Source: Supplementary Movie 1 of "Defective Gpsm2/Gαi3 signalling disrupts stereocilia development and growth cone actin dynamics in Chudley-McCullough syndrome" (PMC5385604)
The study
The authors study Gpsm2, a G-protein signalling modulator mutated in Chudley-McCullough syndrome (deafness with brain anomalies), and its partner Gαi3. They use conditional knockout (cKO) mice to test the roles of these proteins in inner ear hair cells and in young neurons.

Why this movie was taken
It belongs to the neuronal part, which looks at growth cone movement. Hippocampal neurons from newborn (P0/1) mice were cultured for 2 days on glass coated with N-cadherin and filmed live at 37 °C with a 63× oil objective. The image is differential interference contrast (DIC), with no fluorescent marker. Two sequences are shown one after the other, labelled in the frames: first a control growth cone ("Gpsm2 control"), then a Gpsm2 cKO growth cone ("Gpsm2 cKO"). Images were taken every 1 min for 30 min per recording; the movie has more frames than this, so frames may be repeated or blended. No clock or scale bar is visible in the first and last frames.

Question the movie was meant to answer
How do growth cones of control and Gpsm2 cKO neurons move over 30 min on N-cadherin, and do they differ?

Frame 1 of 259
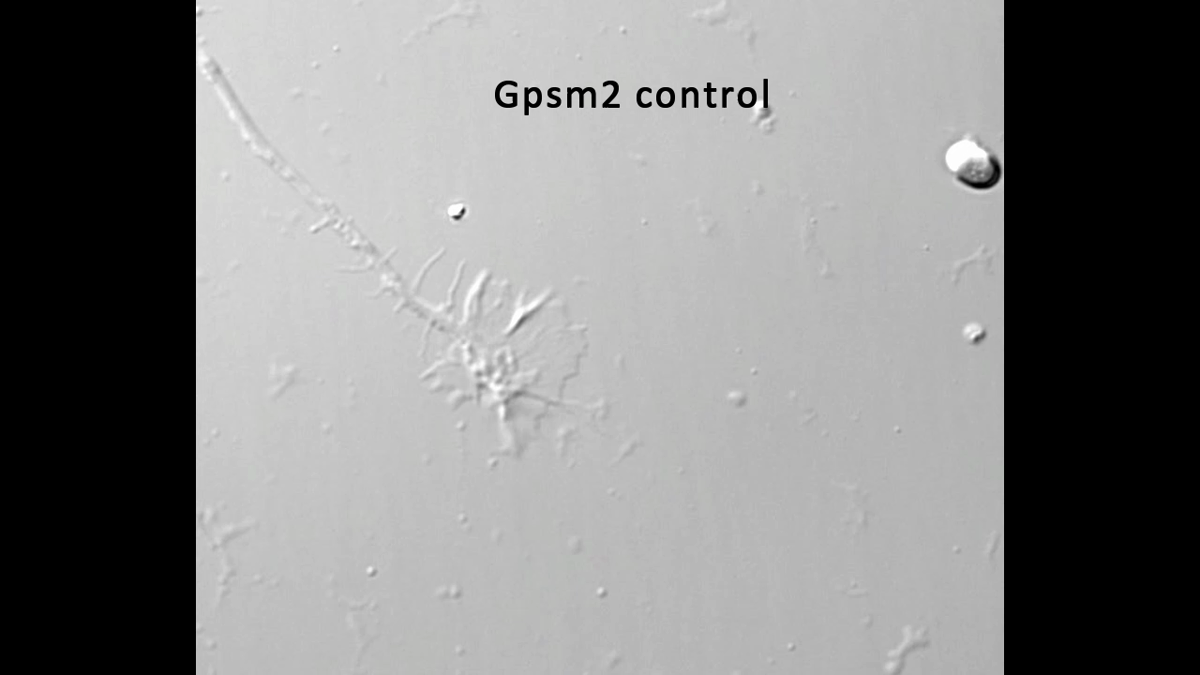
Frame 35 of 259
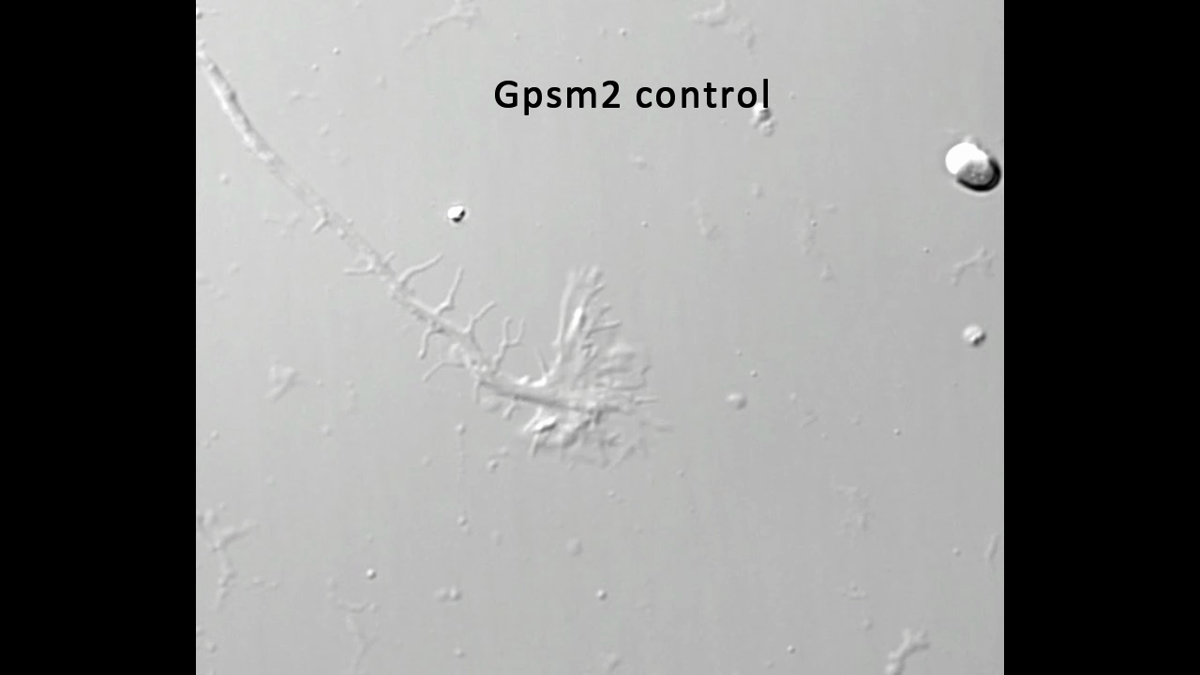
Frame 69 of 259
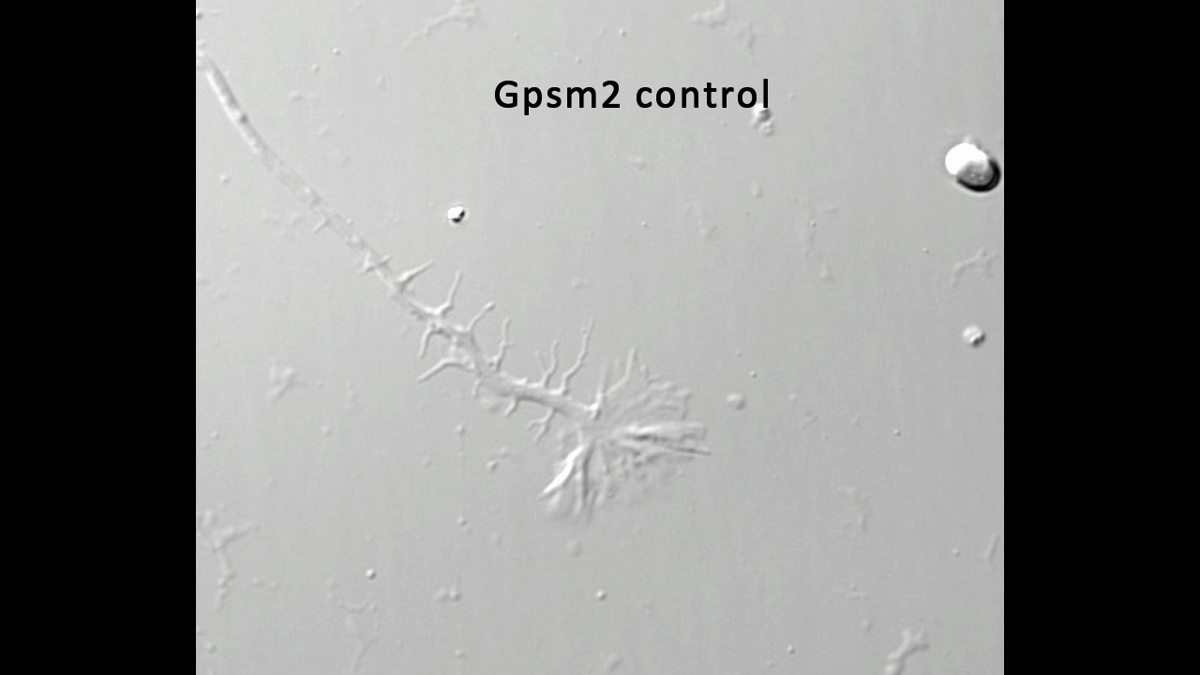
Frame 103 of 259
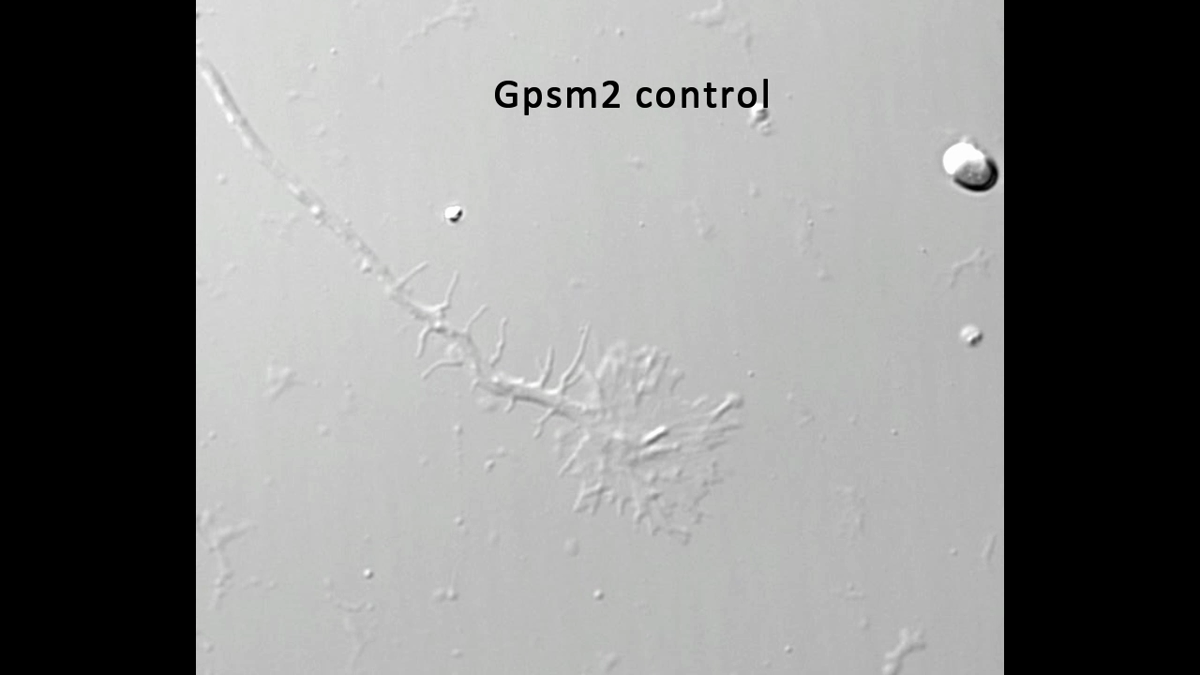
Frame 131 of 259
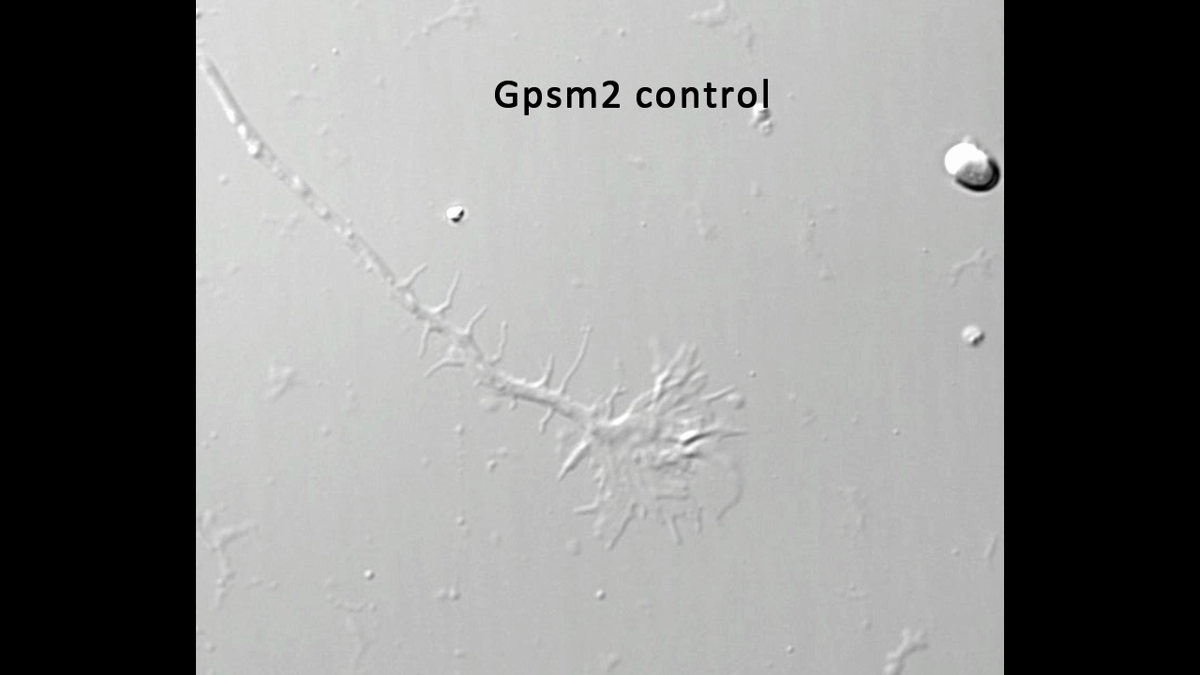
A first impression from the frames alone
The control leaves a dense comb of anchored filopodia behind its cone, while the cKO leaves little lasting trail. Seen: the control shaft keeps many short, often forked side processes, and several hold their places for much of the recording as the cone moves on. The cKO distal shaft is mostly bare, with a few fine filopodia. Its most prominent remnant, the forked process visible by frame 244, loses its long arm between frames 252 and 253. Known: retraction fibres and shaft filopodia persist while their adhesions hold. Inference: Gpsm2 loss could shorten the life of rear N-cadherin adhesions or speed removal of their actin, which would be a defect in what the cone leaves behind rather than in its forward speed. There is one cell per genotype, and shaft age, neurite type and DIC contrast may differ.

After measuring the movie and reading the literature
Different shading directions exaggerate a filopodia difference
The mutant nerve fibre looks bare and the control comb-like partly because the two clips have image shading directions about 90 degrees apart, which hides thin side processes in one clip; about half as many strong processes remain in the one mutant cell after matching, and one cell each cannot tie that to the gene.

In one control and one Gpsm2 cKO cell, the control axon carries a comb of side processes and the cKO axon looks almost bare. The comb is real: 9 of 9 traced processes stand well above background and remain visible at the end. They were picked because they were visible midway, and at least four older ones vanish. The raw deficit is real too: at a strict threshold 15 ridges flank the new control shaft and 5 the cKO shaft.

The two clips, however, are not optically comparable. DIC shows edges along one axis only (PMC10097662). Debris shading points to 139 degrees in the control (32 particles) and 46 degrees in the cKO (27 particles), while both axons run at about 140 degrees. Side processes are therefore bold in the control, and several in the mutant lie within 12-21 degrees of the blind direction. The same optics make the control shaft glassy (contrast 10) and the mutant shaft bold (71-113), which lost rear adhesion would not predict. Recomputed with the mutant's shear, the control's nine filopodia fall from a median of 27 to about 10. After a sine correction, traced processes are alike: 29.7 in 9 control and 26.9 in 6 cKO.

The optics do not explain everything. With the mutant's shear the control still shows 11 strong ridges against 5 (13 against 12 at a looser threshold, where background ridges intrude). An earlier reverse-direction count that seemed equal failed its blank test, with 5-8 false ridges, and is withdrawn. The angle trend within the cKO clip alone is not significant (n = 6, p 0.11).

Lifetime is not settled. One mutant process held for about 12 images, one stayed to the end and one weakened. The arm lost between frames 252 and 253 was a recent piece of the cone's side lobe seen in two images, not an old anchor.

Seen: a shear difference in both clips and a reduced, roughly twofold residual between two cells. Untested: any gene effect, adhesion or actin cause, and why the clips differ in shear. The paper's own still pair shows mostly smooth shafts in both genotypes, and its growth-cone passages and Figs 7-9 report speed, pauses and actin, not trails. I rate the genotype claim unsupported and the striking contrast at least partly, probably mostly, an optical artefact. A fair test needs many blinded cells at matched shear or with a membrane label.

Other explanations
R1. Gpsm2 loss leaves fewer or shorter-lived rear filopodia (reader's idea). For: about a twofold deficit of strong ridges survives shear matching (11 versus 5); k1 is lost and a stub weakens after about 12 images. Against or missing: one cell each; control also loses at least 4; k3 persists; no adhesion or actin marker; the prominent lost arm was not a trail anchor; in Fig. 7d both genotypes have mostly smooth shafts. About 12%.

R2. The residual is ordinary cell, neurite-type, age or debris variation. For: Fig. 7d control is not comb-like; the cKO shaft was thicker or is optically made so, unknown. Untested. About 50% as the source of the residual.

R3. The residual is measurement: different filopodial angles, shaft halo and debris ridges. Blank shifted curves on recorded cKO already give 0-5 ridges at threshold 4. About 35% as its source.

R4. Focus or noise difference as main cause: median noise 0.47 and 0.53; about 3%.

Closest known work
Nearest: PMC10097662 (opened in passages): conventional DIC has contrast along the shear direction and none in the orthogonal one. Same principle; what is left as new is only that it confounds this particular pair of clips.

PMC2696597 (opened in passages): Eps8-null hippocampal neurons have MORE axonal filopodia, length unchanged. Different gene, opposite sign, not a trail.

PMC6946565 (opened in passages): same laboratory and N-cadherin DIC assay; Vangl2 loss raises N-cadherin clutch coupling and speed. The passages read report no retained shaft filopodia.

PMC5385604 (source, opened): speed, pauses, actin.

PMC4167701 (abstract only): filopodial adhesion maturation in fibroblasts.

No Gpsm2 paper on retained axonal filopodia was found in title and abstract searches.

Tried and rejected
Equal matched-shear count (16 versus 17 at threshold 4): rejected after the blank and regularisation tests. Re-rendered cKO counts at threshold 8 also vary (12, 7, 3 for eps 0.08, 0.15, 0.3), so the cKO-to-control direction is not used for counting. 'Thinner calibre' as the residual: not favoured, since corrected contrasts of traced processes overlap (29.7 and 26.9), though only visible ones were traced. Debris angular spectrum discarded because of mask-edge power. Fixed-position kymographs not used as counts because debris and halo streak. Single-image lifetime traces used only roughly. Further searches gave no closer case.

